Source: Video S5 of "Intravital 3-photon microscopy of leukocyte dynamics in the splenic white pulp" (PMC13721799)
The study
The authors built a platform that holds the surgically exposed spleen of a living, anaesthetised mouse steady under a 3-photon microscope, so that immune cells can be filmed in the white pulp, which lies deep below the capsule. They then track the cells and analyse how they move.

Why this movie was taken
It follows two lymphocyte types together over a longer period. Female mice, 6–10 weeks old, received an intravenous transfer of polyclonal GFP-expressing T cells (white) and tdTomato-expressing B cells (magenta), mixed 1:1. Two label-free signals are also shown: second harmonic generation (SHG, cyan), which reports collagen, and third harmonic generation (THG, yellow), which the authors use to see blood vessels. Excitation was at 1,300 nm. Stacks were taken every 30 s; the general 3-photon settings were 13 planes, 3 µm apart. The movie opens with a title card, then shows a single panel with a clock (h:mm:ss) that reaches 1:39:30. Scale bar 25 µm.

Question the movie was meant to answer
How do transferred T cells and B cells behave in the white pulp during prolonged imaging, and do the two types differ?

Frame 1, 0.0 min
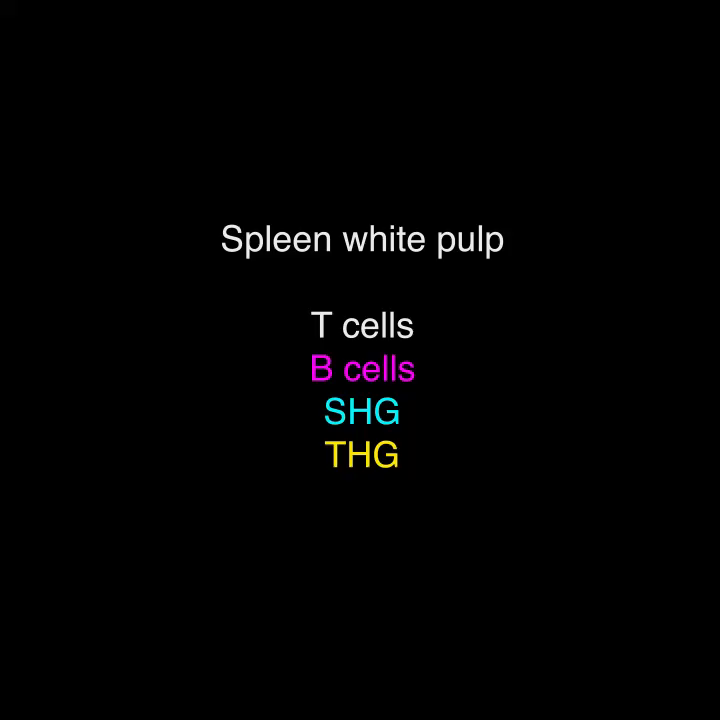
The white pulp is the spleen's lymphoid compartment, where T and B lymphocytes leave the blood and search for antigen. In mouse spleen generally, T cells gather in the periarteriolar sheath around the central arteriole and B cells in adjoining follicles. Fibroblastic stroma holds this division: CCL19 and CCL21 attract CCR7-bearing T cells, while CXCL13 draws CXCR5-bearing B cells. Each type crawls by actomyosin-driven amoeboid movement along stromal networks, T cells scanning dendritic cells and B cells scanning follicular dendritic cells. In lymph nodes, naive T cells typically move at about 10–12 µm/min and B cells at roughly half that.

The experiment asks whether a similar difference holds in the spleen. Transferred GFP-expressing T cells and tdTomato-expressing B cells share one host, so both face the same tissue, temperature and blood supply. SHG from collagen and THG, used here to see vessels, should supply fixed landmarks for separating crawling from tissue drift. Because the cells are polyclonal and no immunisation is mentioned, I expect steady-state surveillance rather than an antigen response.

This opening frame is only a title card naming the tissue and four signals, so it shows no cells and says nothing yet about their positions, shape or motility.

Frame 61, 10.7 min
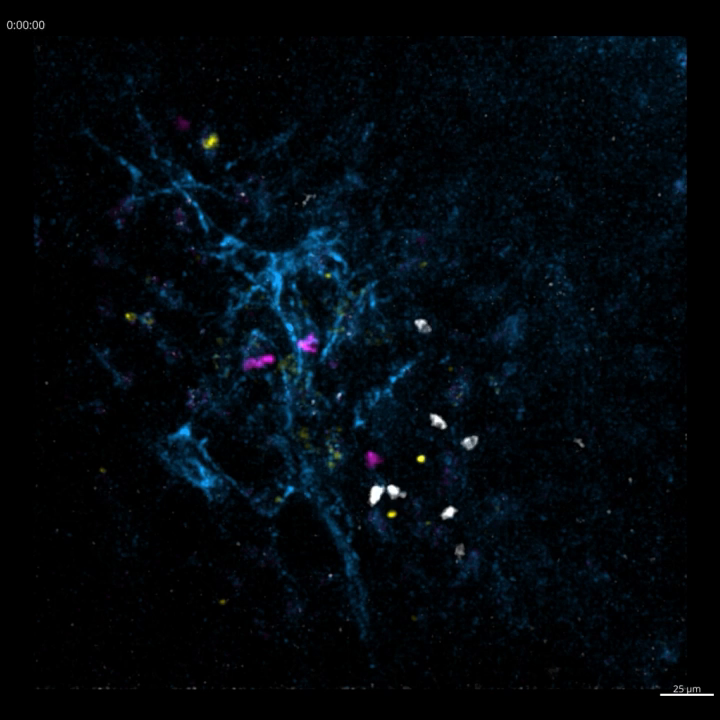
The transferred lymphocytes are already inside the tissue and partly sorted, though the clock reads 0:00:00, so this is a starting snapshot and shows no movement yet. Collagen forms a branching scaffold, probably fibres around an arteriole and its branches, and THG speckles along it may mark vessel wall or blood cells. The compact THG bodies elsewhere are harder to assign.

About half a dozen GFP-expressing T cells sit loosely grouped on one side of the scaffold, while two bright B cells lie against or between its strands and a third sits close to the T cells. This could be a T-zone edge or a route that B cells cross, but so few cells cannot define a boundary, and unlabelled host lymphocytes probably fill the dark spaces. One B cell is stretched to about 14 µm and several T cells are irregular, which suggests polarised, crawling cells; later positions must confirm that.

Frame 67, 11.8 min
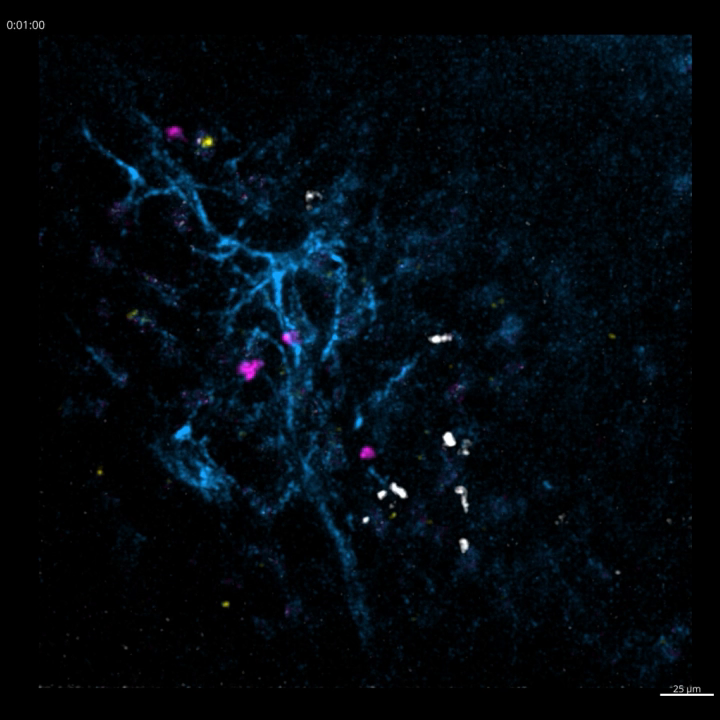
Both lymphocyte types are crawling, which confirms the motility their shapes suggested: over one minute the collagen branches stay almost in place while cells shift against them. The B cell beside the central strand first stretches across it as two lobes joined at the collagen, then gathers into a compact body on it, about 9 µm from its start. It is probably squeezing past the fibre with its actomyosin cortex, though it could be passing above or below. The other B cells move roughly 4–6 µm, and the elongated one shortens into a lobed shape.

Three T cells travel about 9–10 µm, two of them stretching out, but others move only 3–4 µm. The two types therefore overlap so far, and a minute is too short to rank them. Headings differ between T cells, which argues against drift or a shared gradient.

The THG speckles along the scaffold fade, making fixed vessel wall less likely and passing blood cells more plausible, although a small focal shift could also remove them.

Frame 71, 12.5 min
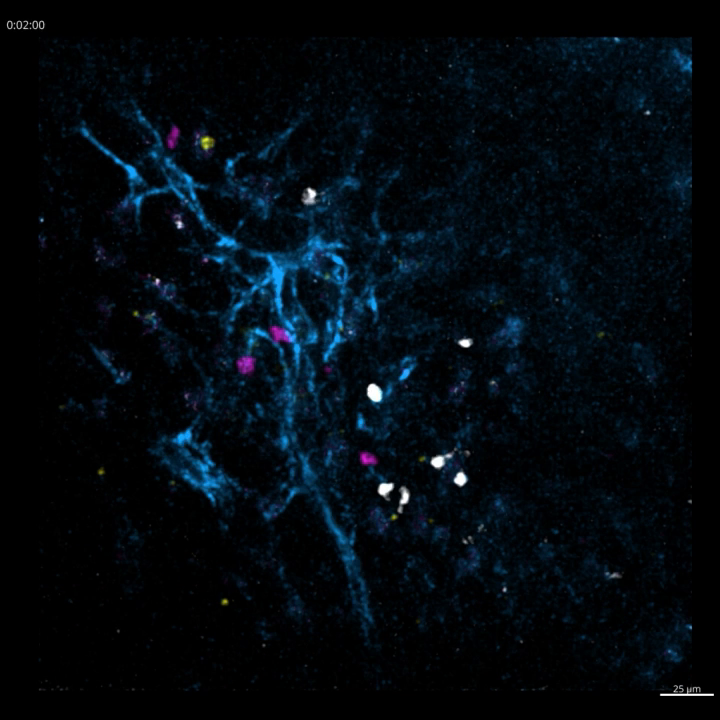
The T cells now travel and turn over faster than the B cells, the first hint of the expected difference. One T cell near a short collagen strand advances about 12 µm in this minute, mostly in its first half, and shortens afterwards. Another appears against the strand's far side within 30 s, then rounds up. No T cell visible a minute earlier was close enough to have crawled there, so it probably rose into the imaged slab from another depth, just as the lowest T cell of the group fades. Others shift only about 2–3 µm, which fits stop-and-go searching, and swaps within the cluster leave some identities uncertain.

The four B cells move roughly 1–6 µm but keep remodelling. The central one stretches obliquely and slides off the fibre to one side while still touching it, so contact continues without arrest. The others mainly change outline in place. Two compact THG bodies stay put, suggesting resident structures rather than flowing blood cells.

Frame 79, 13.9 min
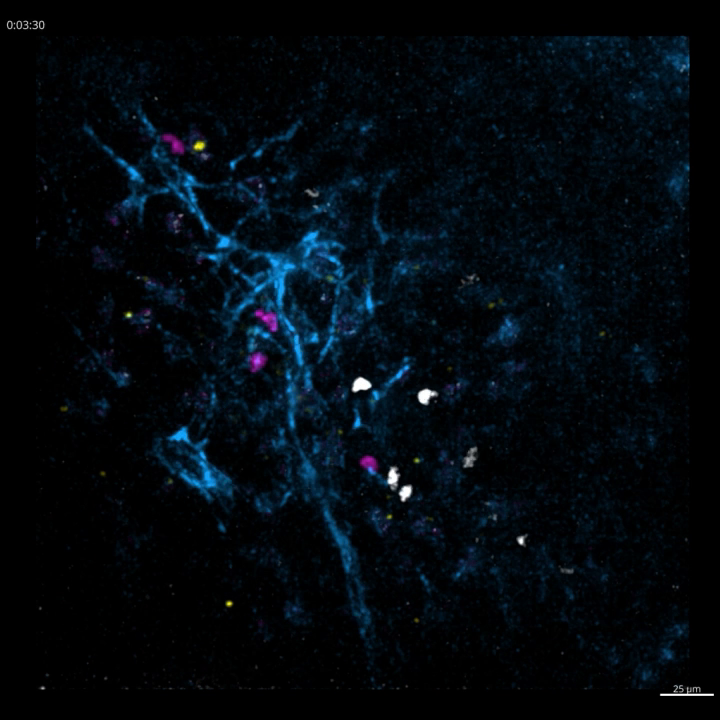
The T cells keep changing depth as well as position, so the set in view turns over while the same four B cells persist. By 3:00 the T cell beyond the short collagen strand has faded, and another has appeared about 30 µm away. That is too far for a plausible 30 s crawl, so it probably rose from another level. The neighbouring T cell slides off the strand's end, about 7 µm in 90 s. In the lower cluster, one pair dims to a faint remnant while the other stays close together, changing shape beside a B cell. Because collagen detail also changes slightly, a focal shift may contribute to the fading.

The B cells are slower but not arrested. The central one moves about 9 µm, leaving the main fibre, its left neighbour moves about 6 µm, and the other two mostly remodel in place.

The THG body beside the uppermost B cell shifts about 4 µm against the collagen without leaving, as a resident cell that moves slightly or changes shape would.

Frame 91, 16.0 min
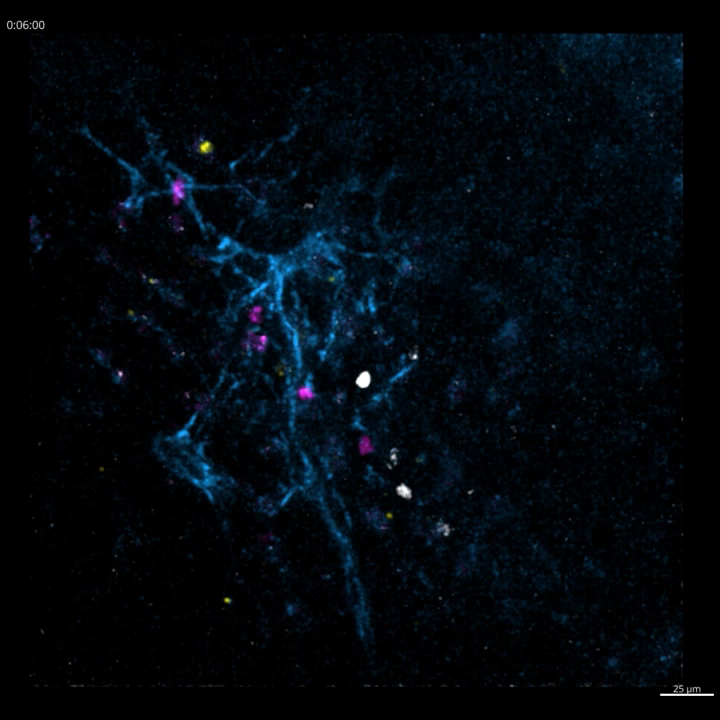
The B cells now show sustained directional travel, which weakens the earlier picture of them as uniformly slow. The uppermost B cell advances about 21 µm in 2.5 min, leaving the THG body behind and reaching a collagen junction at roughly 8 µm/min. Its fairly even steps while the collagen barely moves suggest persistent crawling, perhaps guided by stroma accompanying the fibres, rather than drift.

A fifth B cell appears beside the central strand by 4:00, probably from another depth, then moves about 11 µm onto it. The left-hand pair draws closer, and the B cell beside the T cells moves about 8 µm away from them, so no stable T–B contact is evident.

The T cells differ among themselves. One barely moves beside the short strand, while its neighbour bends around the strand's tip and dims. The lower pair is joined by others by 5:00, but one bright cell and faint remnants remain at 6:00. Depth changes therefore still cut T-cell tracks short, complicating the speed comparison.

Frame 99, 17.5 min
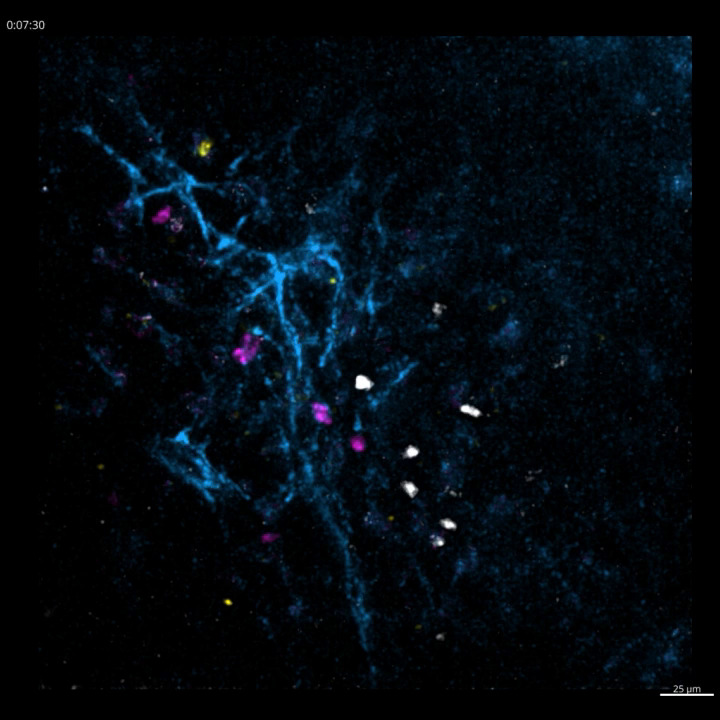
The T cells now clearly reach higher speeds than the B cells, although only some of them run. The dim T cell at the tip of the short strand was leaving rather than lost: it travels about 25 µm into the open parenchyma, covering nearly 10 µm in each of the first two 30 s steps before slowing. Another brightens from a faint trace and runs toward the cluster at about 15 µm/min over the last 30 s, nearly at right angles to the first, which again argues against drift. A third stretches into a rod, then shortens, an amoeboid extension and rear-retraction cycle. The bright T cell beside the strand only changes shape, perhaps held by an unlabelled dendritic cell or simply pausing.

The B cells also vary. The uppermost continues past the collagen junction, about 13 µm at 8–9 µm/min, so the fibre was crossed rather than followed. The central one moves about 12 µm off its strand, while the left-hand pair merges into one outline, either touching or overlapping in depth.

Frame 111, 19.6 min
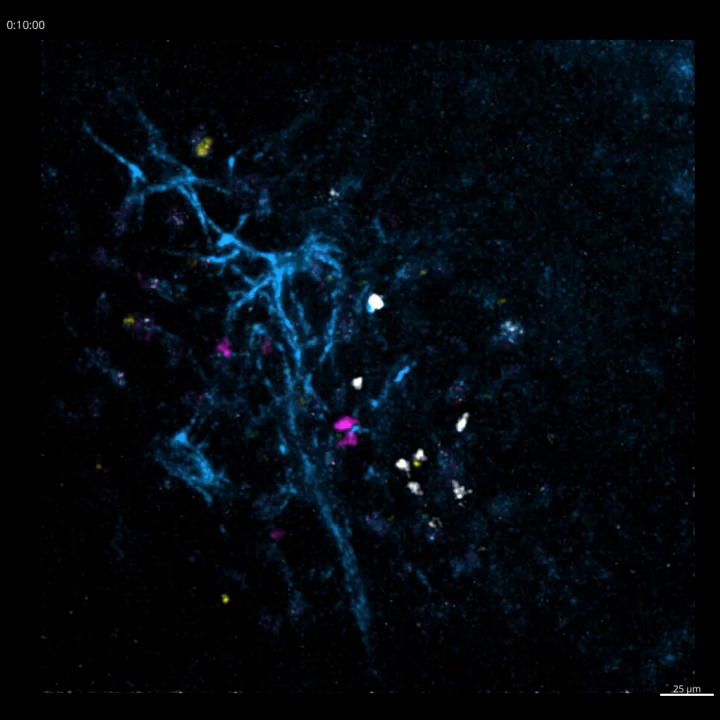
The T cells shift from runs to local searching while the B cells carry the clearer directed movement, so the speed difference is intermittent. The T cell beside the short strand stays within about 3 µm, dimming as it elongates and then rounding up, so it is probably tethered or probing in depth. Another T cell appears beside the curved collagen by 8:30 and also stays put. The recent runner's likely successor ends only about 7 µm away, although two bodies there make its identity uncertain. The lower group keeps forming lobes and exchanging cells through depth.

The central B cell crawls about 12 µm toward its neighbour, at roughly 5 µm/min. They are side by side by 9:00 and remain so through 10:00, perhaps meeting on shared stroma, though depth overlap is possible. The uppermost B cell vanishes within 30 s while nearby collagen stays sharp, favouring exit from the imaged depth. The merged left-hand outline shrinks, and a faint B cell lies about 19 µm away by 10:00, so any contact there was probably brief.

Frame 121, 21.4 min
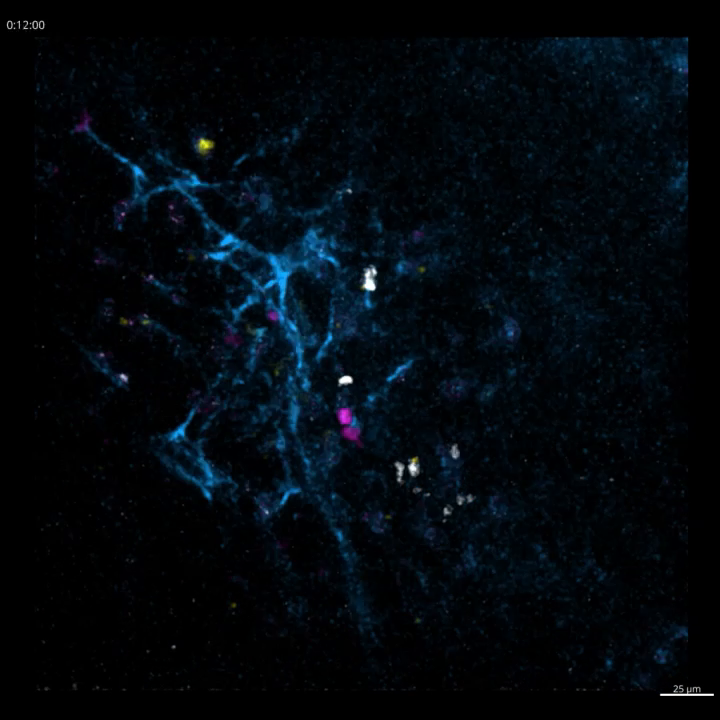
The B cells show both persistent crawling and lasting association. The central pair stays together through 12:00, now at least 3 min, lengthening and turning beside a small collagen strand. At 11:30 the upper cell extends a lobe toward the neighbouring T cell, then withdraws it without clear contact. Adhesion or shared stroma probably holds the pair, though depth overlap remains possible.

The faint left-hand B cell instead crawls about 15 µm to the main collagen trunk, near 7 µm/min in fairly even steps, ending farther from its former partner; this supports only a brief encounter. Another B cell enters view by 10:30 and reaches the tip of the outermost collagen branch.

The T cell at the curved collagen was pausing rather than arrested: it stretches, then moves about 12 µm, mostly in the last minute. The T cell by the short strand shifts only about 6 µm. The lower T cells dim together at 12:00, so a focal shift is more likely than coordinated departure.

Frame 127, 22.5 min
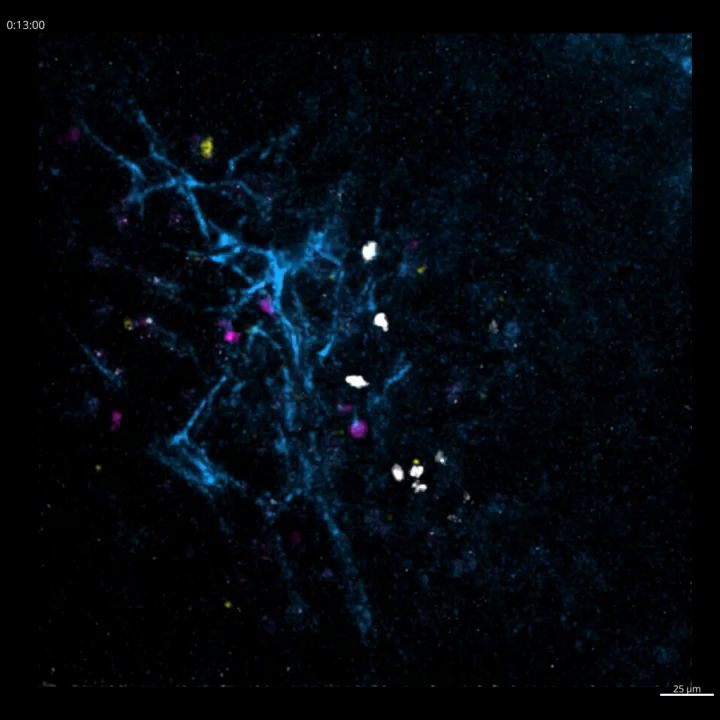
The GFP-expressing T cells move in bursts and through depth. The one leaving the curved collagen travels about 9 µm in the first 30 s but only 3–4 µm in the next, contracting into a compact body. A second appears behind it as a small spot, then enlarges almost in place, so it probably rose into view. The T cell above the B-cell pair elongates and shifts about 5 µm toward the short strand. The lower T cells brighten again near their former positions as new collagen detail appears, strengthening the focal-shift explanation for their joint dimming.

The central B-cell pair is loosening: its centres part from about 8 to 11 µm, then the upper cell fades to a trace while the lower rounds up. The association was therefore probably temporary and weakly adhesive, if it was contact at all. The outermost B cell crawls steadily off the collagen tip, about 8 µm in this minute, so the fibre end is no barrier. The trunk B cell moves only about 4–5 µm, while its former partner brightens in place, probably because of depth.

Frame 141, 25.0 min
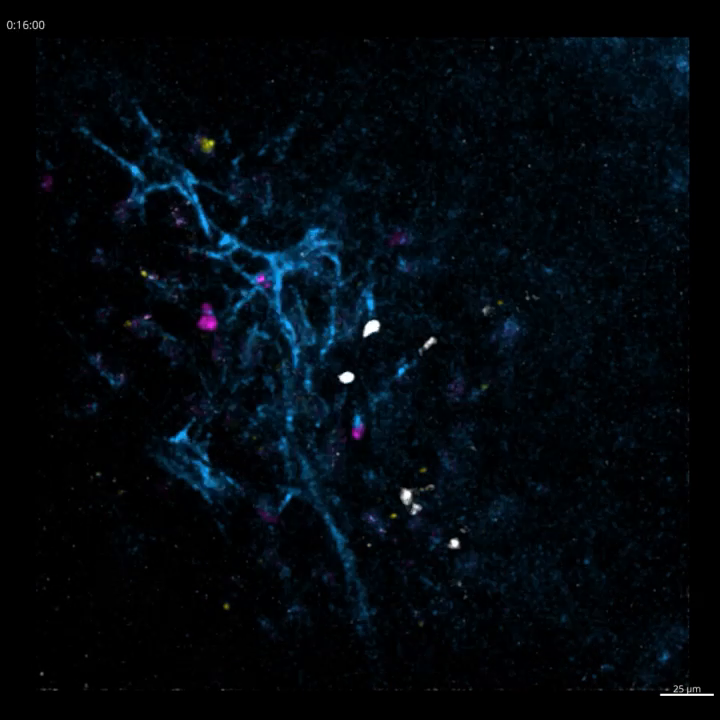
The B cells cover more ground than most T cells here, so the T-cell advantage again looks intermittent. The trunk B cell crawls about 12 µm along the collagen toward its junction, while its former partner moves about 13 µm away, widening the gap between them. A lower B cell advances steadily at roughly 5 µm/min, and the outermost one, faint midway, probably continues at about 8 µm/min.

The remaining B cell of the central pair barely shifts after its companion disappears. Its partner was therefore not needed to hold it; local stroma or another unlabelled cell is more likely.

Two T cells near the short strand stay within about 5 µm while repeatedly stretching and rounding, consistent with local scanning. The T cell above them instead dims as it travels roughly 10 µm toward the collagen in the first minute, then nearly vanishes. Another brightens in place and elongates. Migration through depth is likely, although changing collagen detail also suggests some focal shift.

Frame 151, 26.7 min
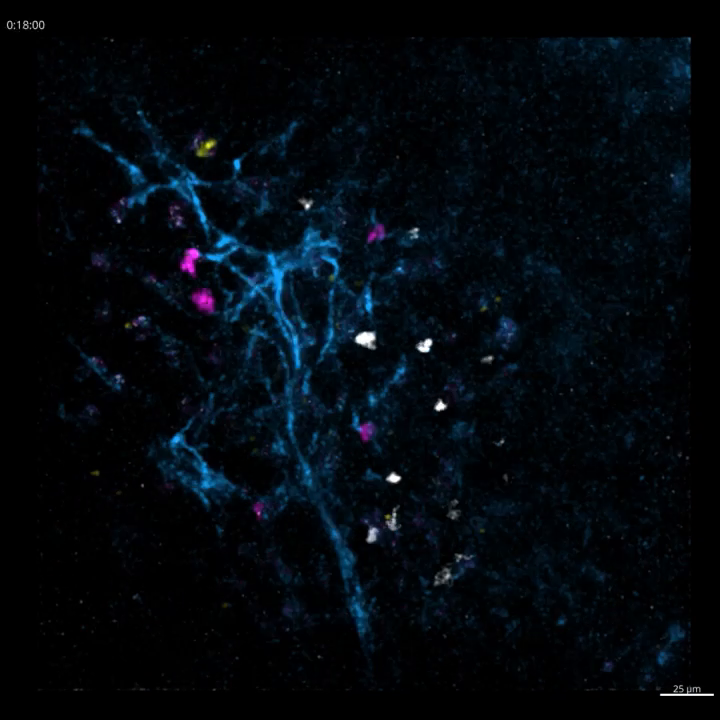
The T cells are mostly scanning locally and changing depth, while several B cells keep crawling steadily. The bright T cell by the short strand moves only about 6 µm in 2 min, repeatedly reshaping. Its neighbour dims to a spot within 30 s and is then lost, while another brightens and appears almost in place. The lower T cells reshuffle: one comes into view about 25 µm from the group, too far to have crawled there in 30 s, so it probably came from another depth. Sharper collagen detail means a focal shift may contribute, though opposite changes in neighbouring cells point to real migration through depth.

Two left-hand B cells converge. One emerges beside the collagen by 17:00 and brightens as it approaches the other, which first remodels, then advances about 8 µm in a minute. Their separation falls from about 34 to 19 µm, perhaps along shared stroma, without contact yet. The survivor of the central B-cell pair stays within about 4 µm beside its small strand, supporting local anchorage.

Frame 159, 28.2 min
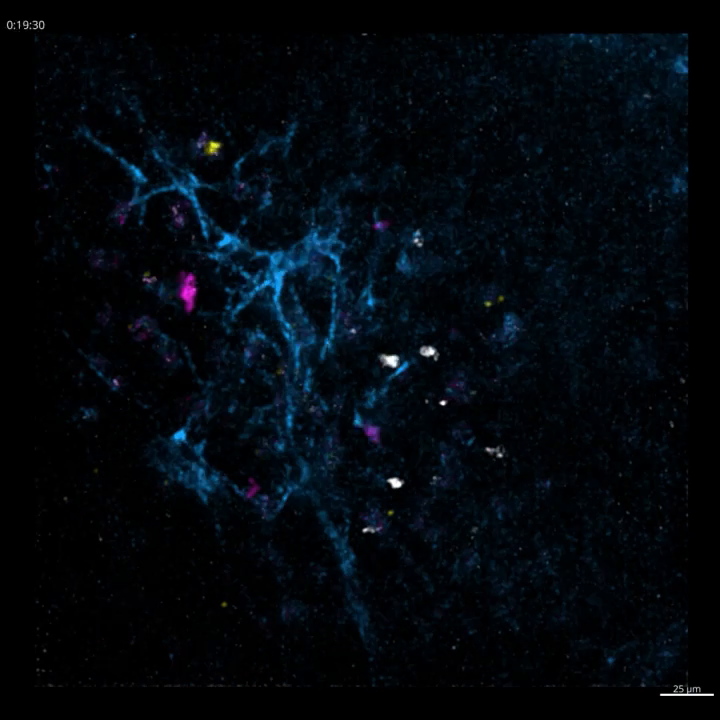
The two left-hand B cells complete their approach and meet, though probably in passing. They close to about 15 µm between centres by 18:30, form one three-lobed outline at 19:00, then a single slimmer body about 18 µm long. The smaller outline means one has slid over or under the other or left the imaged depth, so touch and overlap in depth cannot be told apart. The lower B cell crawls roughly 8–10 µm in 90 s along the collagen, while the survivor of the earlier pair stays beside its small strand, supporting anchorage.

The bright T cell by the short strand ends its long local scanning and runs about 15 µm, with its fastest 30 s step near 7 µm. At 19:00 it trails a thin tail opposite its heading, probably a uropod being retracted by actomyosin. It nears a T cell that barely moves, without contact.

The lower T cells brighten together, then fade, again favouring a focal shift, since trunk collagen also changes.

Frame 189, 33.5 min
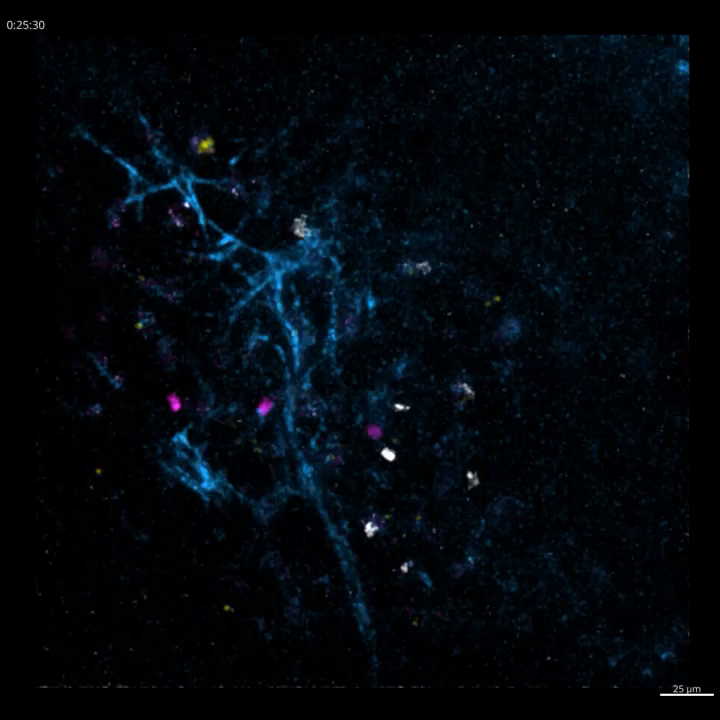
The two left-hand B cells separate, so the single outline at 19:30 probably held both, one over the other, and neither had left. They draw out to about 32 µm end to end by 21:30, joined by a thin bridge that may be a trailing uropod or weak adhesion, and are apart by 22:30. Both then fade from view. This could resemble division, but two cells were seen converging.

The lower B cell is the most persistent mover, crawling about 39 µm roughly parallel to the collagen trunk and speeding up from about 5 to 9 µm/min. The anchored B cell stays put even as its strand fades, so the strand probably slipped out of focus. A T cell creeps to about 12 µm from it at only 2 µm/min, without contact.

The T-cell runner slows after rounding the strand's tip by 21:30, and probably merges in outline with another T cell. Another brightens almost in place at the collagen hub, probably rising from depth.

